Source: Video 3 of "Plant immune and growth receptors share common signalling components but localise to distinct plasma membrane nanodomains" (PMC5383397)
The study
The authors use live imaging to compare how the plant immune receptor FLS2, which senses bacterial flagellin, and the growth hormone receptor BRI1 are arranged and move in the plasma membrane of leaf epidermal cells.

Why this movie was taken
By its caption, it is the same-receptor reference for two-colour imaging. A Nicotiana benthamiana leaf epidermal cell transiently co-expresses FLS2-GFP (green) and FLS2-mCherry (magenta); places where both signals are present appear white. No ligand treatment is stated. It was filmed by variable angle epifluorescence microscopy, which images in or close to the plasma membrane, at 0.25 s per channel for about 200 frames (clock 0 to 99 s). The authors used a spot-enhancing filter on displayed time series. Single merged panel; scale bar 5 µm. Unsure: Video 4 has the same format with BRI1-GFP as green, and no label in the frames tells the two apart; identification rests on file number and caption.

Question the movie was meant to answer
How are the green and magenta signals distributed in the membrane, how do they relate to each other, and how do they behave over time?

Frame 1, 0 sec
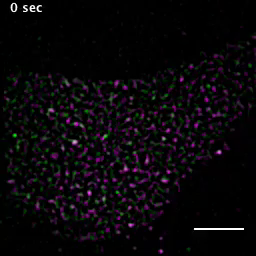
The plasma membrane of a leaf epidermal cell is studded with FLS2, an immune receptor kinase whose outer leucine-rich repeats recognise bacterial flagellin. In other work, the flagellin peptide flg22 makes FLS2 pair with its co-receptor BAK1, launching defence signalling and later FLS2 endocytosis. No ligand is stated here, so this is presumably the resting receptor. The cell makes the same protein with two tags, so the experiment asks how far two pools of one receptor share membrane clusters, and for how long.

FLS2 is already spread across the whole imaged membrane as densely packed foci and short, curved strings, mostly a few hundred nanometres wide. That is near the optical limit, so the real clusters may be smaller. The spot-enhancing filter also suppresses any evenly dispersed receptor. A minority of foci clearly carry both FLS2-GFP and FLS2-mCherry; many others are dominated by one tag, often with the other immediately beside it. Clusters holding few molecules would probably draw uneven mixtures by chance, and movement between the sequential exposures could separate the signals further. The few brightest spots could be large clusters or vesicles just beneath the membrane. One frame cannot show whether any of these foci are stable.

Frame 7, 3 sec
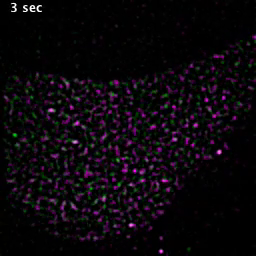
FLS2 sits in two kinds of structure, some held firmly in place and some that are steadily remodelled. The brightest foci stay within roughly 0.1 µm of their starting positions for 3 s, including the isolated one at the cell's edge and several inside the patch. A freely diffusing membrane protein would usually wander further, so these receptors are probably confined. In Arabidopsis, the cell wall and the cytoskeleton restrict FLS2 movement (PMC6601011). Vesicles docked beneath the membrane could look the same, but none of these foci travels as a moving endosome would.

Between them, the fainter strings and dots change gradually, and one mixed focus inside the patch fades by about 1 s. After 3 s the receptor pattern as a whole still resembles its start, more in FLS2-mCherry (correlation 0.6) than in FLS2-GFP (0.5). Noise is fresh in every exposure and would not keep that memory, so much of the network is probably real structure, with noise adding flicker.

Tag composition partly persists: a GFP-dominated focus stays so. The upper-left mixed focus becomes more mCherry-rich because FLS2-mCherry rises while FLS2-GFP holds steady, so GFP bleaching is not the cause there; a general mCherry brightening contributes.

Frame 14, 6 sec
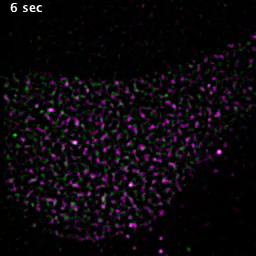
FLS2 foci can gain signal without moving. In the lower part of the patch, one faint mixed focus strengthens over about 3 s, first mainly in FLS2-mCherry, and ends among the brightest, with FLS2-GFP also present. No neighbouring spot visibly travels in to join it. Receptors may be accumulating in a confined cluster, or a vesicle may be settling just beneath the membrane. Small focus changes may add to this, because the patch as a whole dims and recovers slightly. An established mixed focus higher up also dims, then brightens in place, so intensity alone is not a safe measure of receptor number.

The other anchored foci keep their positions, including the edge focus and the GFP-dominated one, extending their confinement to about 6 s. Brightness does not guarantee persistence, though: one bright mCherry focus disappears within about a second. The finer network keeps redrawing, with noise still a possible contributor.

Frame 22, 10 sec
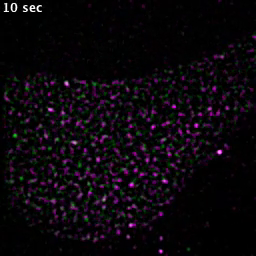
Two FLS2 foci held in place now change composition differently. In the lower part of the patch, one long-lived mixed focus loses about half of its FLS2-GFP signal between about 7 and 9 s, while its FLS2-mCherry stays bright and in place. The mixed focus above it dims in both tags but still shows both at 10 s. Uniform GFP bleaching alone would not easily explain this difference. Bleaching of a few GFP molecules by chance could, as could exchange of receptors between cluster and surroundings.

Clusters also gain signal: a mixed focus at the patch's upper margin brightens in both tags, each by roughly half, and is one of the clearest shared sites by 10 s. No neighbour visibly merges with it, so receptors may be accumulating locally, though a rise into focus is possible.

The edge focus and the GFP-dominated focus remain anchored, extending their confinement to about 10 s. The fine network keeps changing around them.

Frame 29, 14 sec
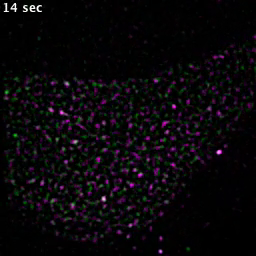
FLS2 foci that looked anchored can still be lost within about a second. Two of them, an mCherry-dominated focus in the patch's upper arm and a mixed one toward its lower edge, hold position until about 12 s, then are no longer distinct by 13 s. Neither visibly travels away. Their receptors may have dispersed, or a docked vesicle may have left the thin imaged layer; neighbouring foci that stay bright argue against a general focus shift.

Other sites gain signal over the same seconds. A faint mixed focus in the lower part of the patch becomes one of the brightest by 13–14 s, with both FLS2-GFP and FLS2-mCherry strong. Joint gain at one spot suits receptors accumulating together, though a rise into focus remains possible. An mCherry-dominated focus in the upper part also strengthens by 12 s and stays to 14 s.

The edge focus, the GFP-dominated focus and the mixed one at the upper margin remain in place, so confinement lifetimes clearly differ between clusters.

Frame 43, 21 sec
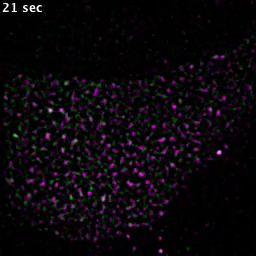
FLS2 foci exchange tag signal in both directions while staying put. The mixed focus in the lower part of the patch keeps its position for 7 s: its FLS2-mCherry climbs further to a peak at about 15.5 s, then falls by about a third by 18 s, while FLS2-GFP changes less until it too slips by 21 s. The upper-margin focus becomes relatively GFP-rich, while a mixed focus below and to its left becomes whiter and brighter. GFP bleaching cannot explain these shifts, and general mCherry bleaching is unlikely because other mCherry-rich foci stay bright. Receptor turnover within confined sites is plausible, though chance bleaching of a few molecules or small focus changes could contribute.

Not every string is transient: one mCherry-dominated site low in the patch is recognisable throughout, and from about 15 s gains a second bright point beside it, forming a short arc, perhaps adjacent clusters along a shared boundary.

At the patch's left margin, the GFP-dominated focus followed since the start drops almost to background at about 15 s and is back at the same spot, fully bright, by 16.5 s. Blinking, a brief exit from the imaged layer or refilling of a confined site would all do this. A second GFP-dominated focus higher on the same margin is lost by 16.5 s and stays dark. The cell-edge focus remains anchored to 21 s.

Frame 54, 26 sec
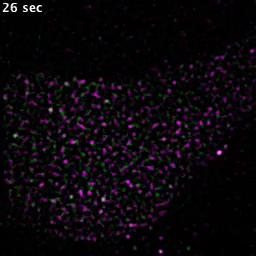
FLS2 clusters keep their places while the two tagged pools within them rise and fall separately, and reversibly. The mixed focus in the patch's upper left, already bright at 21 s, swings toward FLS2-mCherry at about 23 s, then is clearly mixed again by 26 s. Irreversible bleaching cannot explain that recovery; receptor exchange could, as could blinking or sampling noise if few molecules are present. The GFP-dominated focus at the left margin again fades almost to nothing at about 23 s and returns by 25 s. It and another GFP-dominated focus low in the patch gain FLS2-mCherry by 26 s, so initial one-tag dominance need not mean separate clusters.

Near the middle-left of the patch, another mixed focus brightens in both tags to a peak at about 24.5 s, then is mainly mCherry by 26 s. An mCherry focus at the base of the upper arm, in place for at least 15 s, holds until 25 s and vanishes by 26 s without visibly travelling, suggesting dispersal or departure from the imaged layer.

Within the mCherry arc low in the patch, the older point dims while the newer one brightens. The cell-edge and upper-margin foci remain anchored, the latter dimmer.

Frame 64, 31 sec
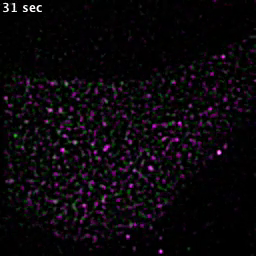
FLS2-GFP and FLS2-mCherry keep varying separately at fixed membrane sites, and the shifts keep reversing. The patch's upper-left mixed focus swings toward mCherry at 28 s, gains relative GFP signal by 30 s, then becomes pinned to neither tag at 31 s. The left-margin focus, recently more balanced, is GFP-dominated again, so its mixing was temporary. Exchange of a few receptors fits, as do blinking and noise.

Centrally, an mCherry-dominated focus strengthens by 29 s and persists, slightly elongated, perhaps as two adjoining clusters. An mCherry focus lower and toward the cell edge barely moves for 5 s, then whitens at 31 s as GFP signal rises, suggesting that tagged receptors can join an existing site.

In the lower patch, a GFP-dominated focus lies directly beside mCherry-rich ones until 30 s. These and the nearby mixed focus dim together at 31 s, so a local change in membrane height is as plausible as receptor loss. The cell-edge focus remains anchored.

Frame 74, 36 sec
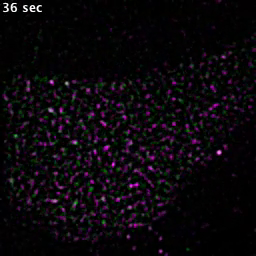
FLS2 now shows how a string-like arrangement can come from neighbouring clusters rather than one continuous structure. In the patch's right half, a row of mCherry-rich foci lasts from 31 to about 33 s, then thins to separate dots by 36 s. In the lower patch, a single mCherry-rich focus holds its place, elongates by about 34–35 s and becomes a doublet by 36 s. A second cluster may have formed beside it, or receptors may have spread; the two look alike near the resolution limit.

The elongated central focus stays put but carries GFP at one end at 32 s and is almost wholly mCherry by 34 s, so its composition changes while its position does not. Just below it, another mCherry focus strengthens by 35 s. A focus at middle-left loses about half of its FLS2-mCherry over roughly 2 s after 32 s while its FLS2-GFP persists, a gradual loss unlike the abrupt ones.

The left-margin GFP focus sinks to near background at about 34–35 s, then is back at full strength in the same place by 36 s. Bleaching cannot do that, so the site blinks, leaves and re-enters the imaged layer, or loses and regains receptors. The cell-edge and upper-margin foci remain anchored to 36 s.

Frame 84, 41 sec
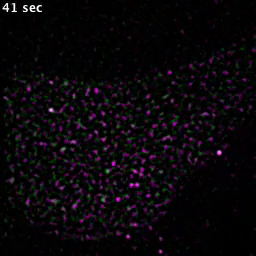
FLS2 can keep two clusters side by side without merging. The mCherry-rich doublet in the lower patch stays in place for 5 s and resolves into two distinct foci by 40–41 s, favouring neighbouring clusters over one spreading structure, though the filter sharpens such gaps. Just below and to its left, an mCherry-dominated focus and a greyer, mixed one also stay separate. The first brightens by 39 s without the second following, so any receptor exchange between them is too limited to even out their tags.

Other sites are briefer. Just above the doublet, an mCherry focus becomes bright by 40 s, then breaks into weaker spots by 41 s, perhaps as receptors disperse. The elongated central focus, after about 10 s in place, fades to a remnant.

At the left margin, the GFP-dominated focus that has held its spot since the start, with brief dark spells, is lost within about a second at 41 s. Nothing visibly travels from it. It had recovered each time before, so only a longer wait could tell another dark spell from real loss.

The cell-edge focus and the brightening upper-left mixed focus remain anchored; the upper-margin focus is still detectable but dimmer.

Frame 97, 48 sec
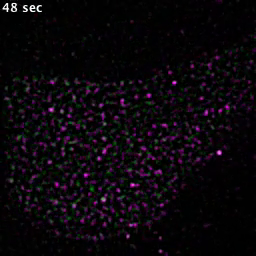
Neighbouring FLS2 clusters now show separate fates, which supports the earlier reading that the lower-patch doublet was two clusters. Its left member keeps its place and stays bright, while its right member weakens from 42 s and remains a faint companion at 48 s. Neither drifts toward the other, so receptor loss from the right site is more likely than merging, though blinking or filtering could exaggerate it. Just below and to the left, the mCherry-dominated focus stays bright to 43 s and is gone by 44 s, yet the mixed focus beside it persists and is brighter in both tags at 45 s and again from 47 s.

The upper-left mixed focus stays anchored but loses about half of its FLS2-GFP while FLS2-mCherry holds, as GFP loss, exchange or bleaching would produce; the mCherry string that touched it disappears by 46 s.

New mCherry-rich sites meanwhile become established: one left of the lower centre, detectable from 43 s and strong by 47 s, and one at the base of the upper arm, from 46 s. The cell-edge focus remains in place, its confinement now reaching 48 s.

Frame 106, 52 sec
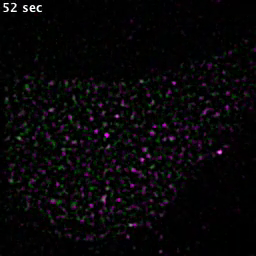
FLS2 clusters can appear almost at once. Just left of the patch's centre, an intense mCherry focus with little FLS2-GFP is absent at 50.0 s, bright half a second later, and holds its place to 52 s. It stays bright while FLS2-mCherry across the patch falls by about a quarter after 50.5 s, so overall brightening cannot explain it. So abrupt a gain suits a preassembled cluster or vesicle entering the thin imaged layer better than gradual recruitment. A weaker mixed focus about 0.6 µm away is still present in the exposure where the newcomer first appears and is lost only afterwards, so the newcomer is probably a separate cluster rather than the neighbour after a short hop.

The lower-patch doublet's right member persists as a faint companion to about 50.5 s, then drops out at 51 s. Its left member dims by 52 s, as do the newer sites left of the lower centre and at the arm's base; the general mCherry dimming contributes to all of these. The upper-left focus loses much of its FLS2-mCherry and looks relatively GFP-rich, but the same dimming makes that weak evidence for exchange. The cell-edge focus stays anchored.

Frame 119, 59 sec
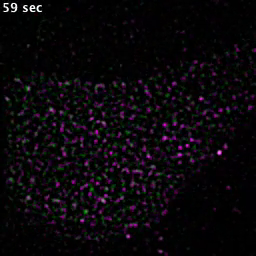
FLS2 lost its most abrupt newcomer much as it gained it. The intense mCherry focus left of the patch's centre holds the same spot and nearly constant brightness until about 57.5 s, then falls almost to background within about a second, by 59 s, while mCherry elsewhere brightens. No spot is seen leaving it. A stationary stay of about 7.5 s with a sudden start and a sudden end suits a vesicle docking and departing, or one bright cluster entering and leaving the imaged layer, better than a cluster slowly filling and dispersing; its signal is near the display ceiling, so small changes could be hidden.

The upper-left mixed focus turns mCherry-rich at 54 s and is balanced again by 57–58 s, another reversal that permanent bleaching cannot explain.

One-tag dominance can also last: in the lower patch, a GFP-dominated focus stays put for all 7 s, a second is present from 57 s, and the mixed focus between them persists. Near the former doublet, an mCherry-rich bar recurs from 53 s, suggesting that receptors reuse a confined site.

In the right half, several mCherry-rich foci strengthen by 58–59 s, helped by a patch-wide recovery of FLS2-mCherry signal. The cell-edge focus remains anchored.

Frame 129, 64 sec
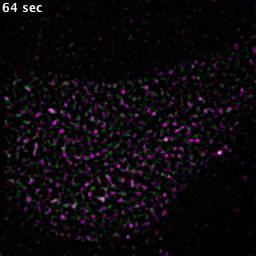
FLS2 sites refill and change tag composition without moving. The upper-left mixed focus brightens from about 61 s and stays bright and slightly elongated to 64 s. In the lower patch, the persistent mixed focus dims and becomes GFP-rich at 60 s, then regains FLS2-mCherry by 61 s. In the right half, an mCherry-dominated focus becomes clearly mixed at 64 s. Exchange within confined sites fits, though blinking or small focus changes could contribute.

Lifetimes still differ between neighbours. An mCherry focus just right of the lower mixed one is bright from 60 to 62 s, holds its place, and is gone by 63 s, without visibly merging. One of the two flanking GFP-dominated foci fades between 59 and 61 s, so only the other supports lasting one-tag dominance.

At middle-left, separate foci line up as an arc at 64 s. Its left end dates from about 61 s, so this could be a shared boundary or chance alignment. The cell-edge focus remains anchored.

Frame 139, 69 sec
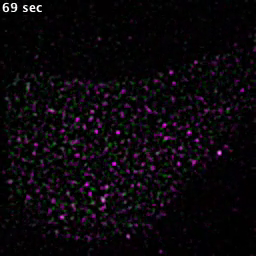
FLS2 establishes strong clusters at fixed sites while looser arrangements fall apart. Near the patch's centre, an mCherry-dominated focus is distinct by 66 s, strengthens by 67 s and keeps its place to 69 s. Another below it stays put from about 65 s and becomes intense by 68 s. Both gain little FLS2-GFP. Receptors could be accumulating there, or vesicles settling at the membrane, and the movie does not separate these.

The middle-left arc has lost its curved left end by 65 s, so chance alignment of separate clusters now looks likelier than a lasting boundary. The right-half focus that whitened at 64 s is mCherry-dominated again by 65 s, so that mixing was too brief to show lasting exchange.

In the lower patch, a GFP-dominated focus remains beside two mCherry-rich ones, and the neighbouring mixed focus also persists, so close clusters do not even out their tags over 5 s. The upper-left mixed focus dims in place; the cell-edge focus remains anchored and mixed.

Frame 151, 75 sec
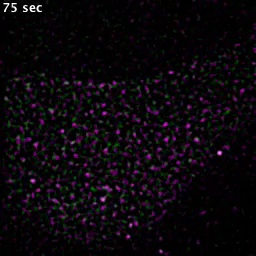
FLS2 signal at one membrane site can fall and return while a nearby site changes differently. Of the two intense mCherry foci established near the patch's centre, the lower loses more than half of its signal by 71 s and stays faint at the same spot, without visibly moving away. The upper nearly vanishes at 70 s, is back in place by 71 s, stays bright to about 74.5 s and collapses again at 75 s. Its return to one spot suits a confined site that loses and regains receptors, though blinking or small height changes could also produce it. An mCherry focus to its right stays recognisable throughout, so these losses are probably local.

In the lower patch, the persistent mixed focus is relatively GFP-rich around 73 s, then brighter and mCherry-rich by 75 s. The GFP-dominated focus beside it flickers but remains, whereas its mCherry-rich neighbours fade, again without tag evening.

Near the left margin, a mixed focus brightens steadily from about 72 s and is prominent by 75 s. The same spot held mixed signal near 61–65 s and then faded, so this looks like a confined site filling again rather than a new one. The cell-edge focus remains anchored, extending its confinement to 75 s.

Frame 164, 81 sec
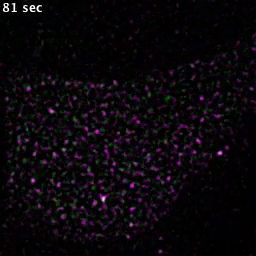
FLS2 accumulates in place at the most persistent mixed site in the lower patch. From about 77 s the focus strengthens in both FLS2-GFP and FLS2-mCherry, and by 81 s it is the brightest inside the patch. An mCherry-rich spot just above it, separate at 76 s, is linked by a short arm from 77 s. Receptors may be passing between the two, but adjoining clusters blurred together would look the same. The GFP-dominated focus nearby still flickers without sharing this gain.

Other sites refill where they stood before. The lower central mCherry focus, faint since 71 s, is bright again at 76–77 s, then fades by 80 s. The upper central one flickers, recovers briefly at about 78 s and is faint from 79 s. Where the earlier doublet's left member sat, mCherry signal rises from about 77 s and holds to 81 s. Such returns to one spot suggest reuse of confined sites, though blinking could mimic it. A newer mCherry focus left of centre strengthens by 79 s and holds to 81 s.

The upper-left focus mainly regains FLS2-mCherry in place. The left-margin mixed focus has now lasted 6 s, most GFP-rich at about 78 s and more mCherry-rich by 81 s. The cell-edge focus remains anchored, so fixed positions coexist with changing receptor signal.

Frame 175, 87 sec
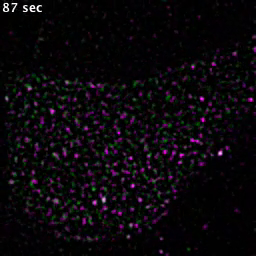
FLS2 sites in the lower patch keep their core while their surroundings come and go. The strongest mixed focus loses its short upper arm, gains an mCherry-rich tail at 83–84 s, then is compact by 85–86 s with both tags retained. No lasting transfer follows, so these links were probably transient neighbours blurred against it rather than stable connections. Its GFP-dominated neighbour stays separate, and an mCherry focus to its right appears by 83 s and holds to 87 s.

Near the centre, the mCherry focus established at 79 s is lost by 82 s. The upper central site, faint since 79 s, is bright again from 82 to 83 s, drops out within half a second, and is back at the same spot by 86 s. It has now gone dark and recovered several times since 66 s without moving, which suits a confined site used repeatedly, though blinking of one persistent cluster would look the same.

In the right half, a single mCherry-rich focus extends into a short row from about 85 s, resembling the earlier doublet. The upper-left focus turns mCherry-rich in place, while the cell-edge focus remains mixed and anchored to 87 s.

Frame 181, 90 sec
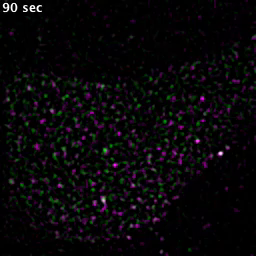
FLS2 keeps its strongest lower-patch site while the signal beside it is rearranged again. The mixed focus holds position with both tags; at about 88 s it has mCherry-rich signal on both sides, a short arm above and a separate spot below. The arm then weakens, and by 90 s the lower spot joins the focus as a tail. Neighbours that come and go on both sides without merging favour separate transient clusters, though local spreading of receptors would look similar.

FLS2-mCherry dims by about a quarter across the patch within a second at 88 s, while FLS2-GFP does not fall, which makes many foci look relatively GFP-rich, including the upper-left one. So sudden a one-tag drop is not gradual bleaching and more likely an imaging or focus change that affects the two channels differently, so these shifts are weak evidence for exchange. Other changes are local: a GFP-dominated focus near the lower left margin appears by 88 s, stays put and weakens by 90 s, while a central mCherry focus strengthens in place. Above it, an mCherry-rich site turns GFP-dominated only at 90 s, too recent to interpret.

The right-half row shrinks to one focus, while the cell-edge focus stays anchored and mixed.

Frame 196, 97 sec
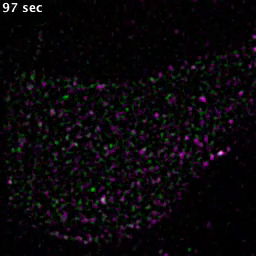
FLS2's persistent sites outlast a further dimming of the patch interior. The brightest FLS2-mCherry foci there lose about a quarter of their signal between 90 and 93 s and do not recover, while FLS2-GFP changes little apart from a brief dip at 96 s. Meanwhile foci along the lower margin and beside the cell-edge focus become more distinct by 97 s. This pattern suits a curved membrane shifting relative to the thin imaged layer, perhaps affecting the two channels unequally, better than receptor loss everywhere, though bleaching may contribute.

Some changes are local. In the right half, a GFP-dominated focus strengthens to intense by 93 s, holds to 95.5 s and is weak again by 96 s, a one-tag rise that dimming cannot explain. The site that turned GFP-dominated at 90 s is mCherry-rich at 91 s and GFP-rich again by 93 s, as turnover or sampling of few molecules would produce. The central mCherry focus is lost by 93 s, and one below and to its right by 96 s; focus may contribute.

The lower-patch mixed focus sheds its tail, dims at 96 s beside a brief GFP spot, then recovers in place. Its GFP-dominated neighbour remains separate, and the cell-edge focus stays anchored.

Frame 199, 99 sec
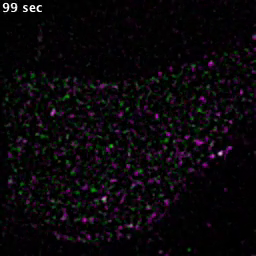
FLS2 ends the recording much as it began, with a few fixed, long-lived sites set among receptor foci that keep changing. The cell-edge focus remains anchored and mixed, so its confinement now spans the full 99 s, and the lower-patch mixed focus also holds its place. The upper-left focus regains strong FLS2-mCherry in place by 98 s and stays bright. Its recovery while much of the interior remains dim points to refilling of a confined site, though blinking or a local height change could do the same.

One-tag dominance persists too: the lower-patch GFP-dominated neighbour weakens and returns without mixing, and another just left of centre stays put beside an mCherry-rich spot.

Because both tags mark one receptor, their limited overlap here is the baseline for judging two different receptors: separate signals need not mean separate receptor types, and shared, lasting sites carry more weight than momentary overlap. The movie cannot tell small-number mixing from genuinely separate FLS2 pools.

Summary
FLS2, the flagellin receptor, is arranged in the plasma membrane of this presumably resting leaf epidermal cell as dense foci near the optical limit. At least a dozen sites stay in place, or keep recurring, through most of the recording. They include mixed foci at the cell's edge, in the lower patch and in the upper left, several along the margins, and some dominated by one tag. Apart from a shared drift of about 0.2 µm, they do not travel. The cell wall and cytoskeleton, which restrict FLS2 movement in Arabidopsis (PMC6601011), are a likely reason.

Other foci last seconds. Two vanish between 12 and 13 s. One arrives within half a second at 50.5 s, stays still at nearly constant brightness and falls away between 57.5 and 59 s. The doublet at 36–41 s behaves as two neighbouring clusters. Tag signals vary separately and reversibly at fixed sites (23–31 s, 54–58 s), so bleaching alone is not enough; exchange, blinking and noise remain possible. FLS2-mCherry also dims across the whole patch within a second at 51 and 88 s without FLS2-GFP following, so composition shifts at those times are weak evidence.

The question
Partly answered. Both tags spread across the same membrane as separate foci. About 43% of FLS2-GFP peaks have an FLS2-mCherry peak within 0.15 µm, against about 11% by chance. Compression mixes the two signals and inflates this, but comparing exposures 5 s apart still gives 24% against 10%, so the tags do share lasting sites. Positions are more stable than composition. The fine network changes gradually: its fainter parts still partly match themselves after 5 s, which fresh noise would not do. No focus convincingly travels or merges.

The movie does not give the true overlap. Small-number mixing, sequential exposures and the spot-enhancing filter could separate the signals. The companion movie of BRI1-GFP with FLS2-mCherry gives similar peak overlap (48%, or 27% at 5 s), so these two displayed clips alone do not distinguish same-receptor from different-receptor arrangement.

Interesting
1. Lasting foci occur at or beyond the patch edge: the cell-edge focus is present in every frame, and one on the lower margin and an isolated spot below it in about nine frames out of ten. The edge focus does not fade over 99 s in either tag. They could be wall–membrane attachment sites with receptor turnover, but autofluorescent wall particles would look similar. Confidence is high for persistence and low for cause. Image untransformed cells, bleach individual foci, and plasmolyse the cell.

2. One site in the lower patch shows FLS2-GFP in about 93% of frames but FLS2-mCherry in only about 4%, beside mCherry-rich and mixed neighbours; an mCherry-only site in the right half is nearly as constant. Receptors may exchange little between clusters, or a few immobile molecules or aggregates may sit there. Confidence is high for the pattern and low for cause. Swap tags, image a tandem GFP–mCherry fusion simultaneously, and count bleaching steps.

3. Some sites go dark and return in place: a left-margin GFP focus at 15, 23 and 34–35 s before its loss at 41 s, and a central mCherry focus repeatedly between 70 and 86 s. This could mean that a membrane scaffold is reused. Confidence is low for that cause, since blinking and height changes fit. Add a uniform membrane marker, bleach single foci, disrupt actin or microtubules, and co-image clathrin and exocyst markers.

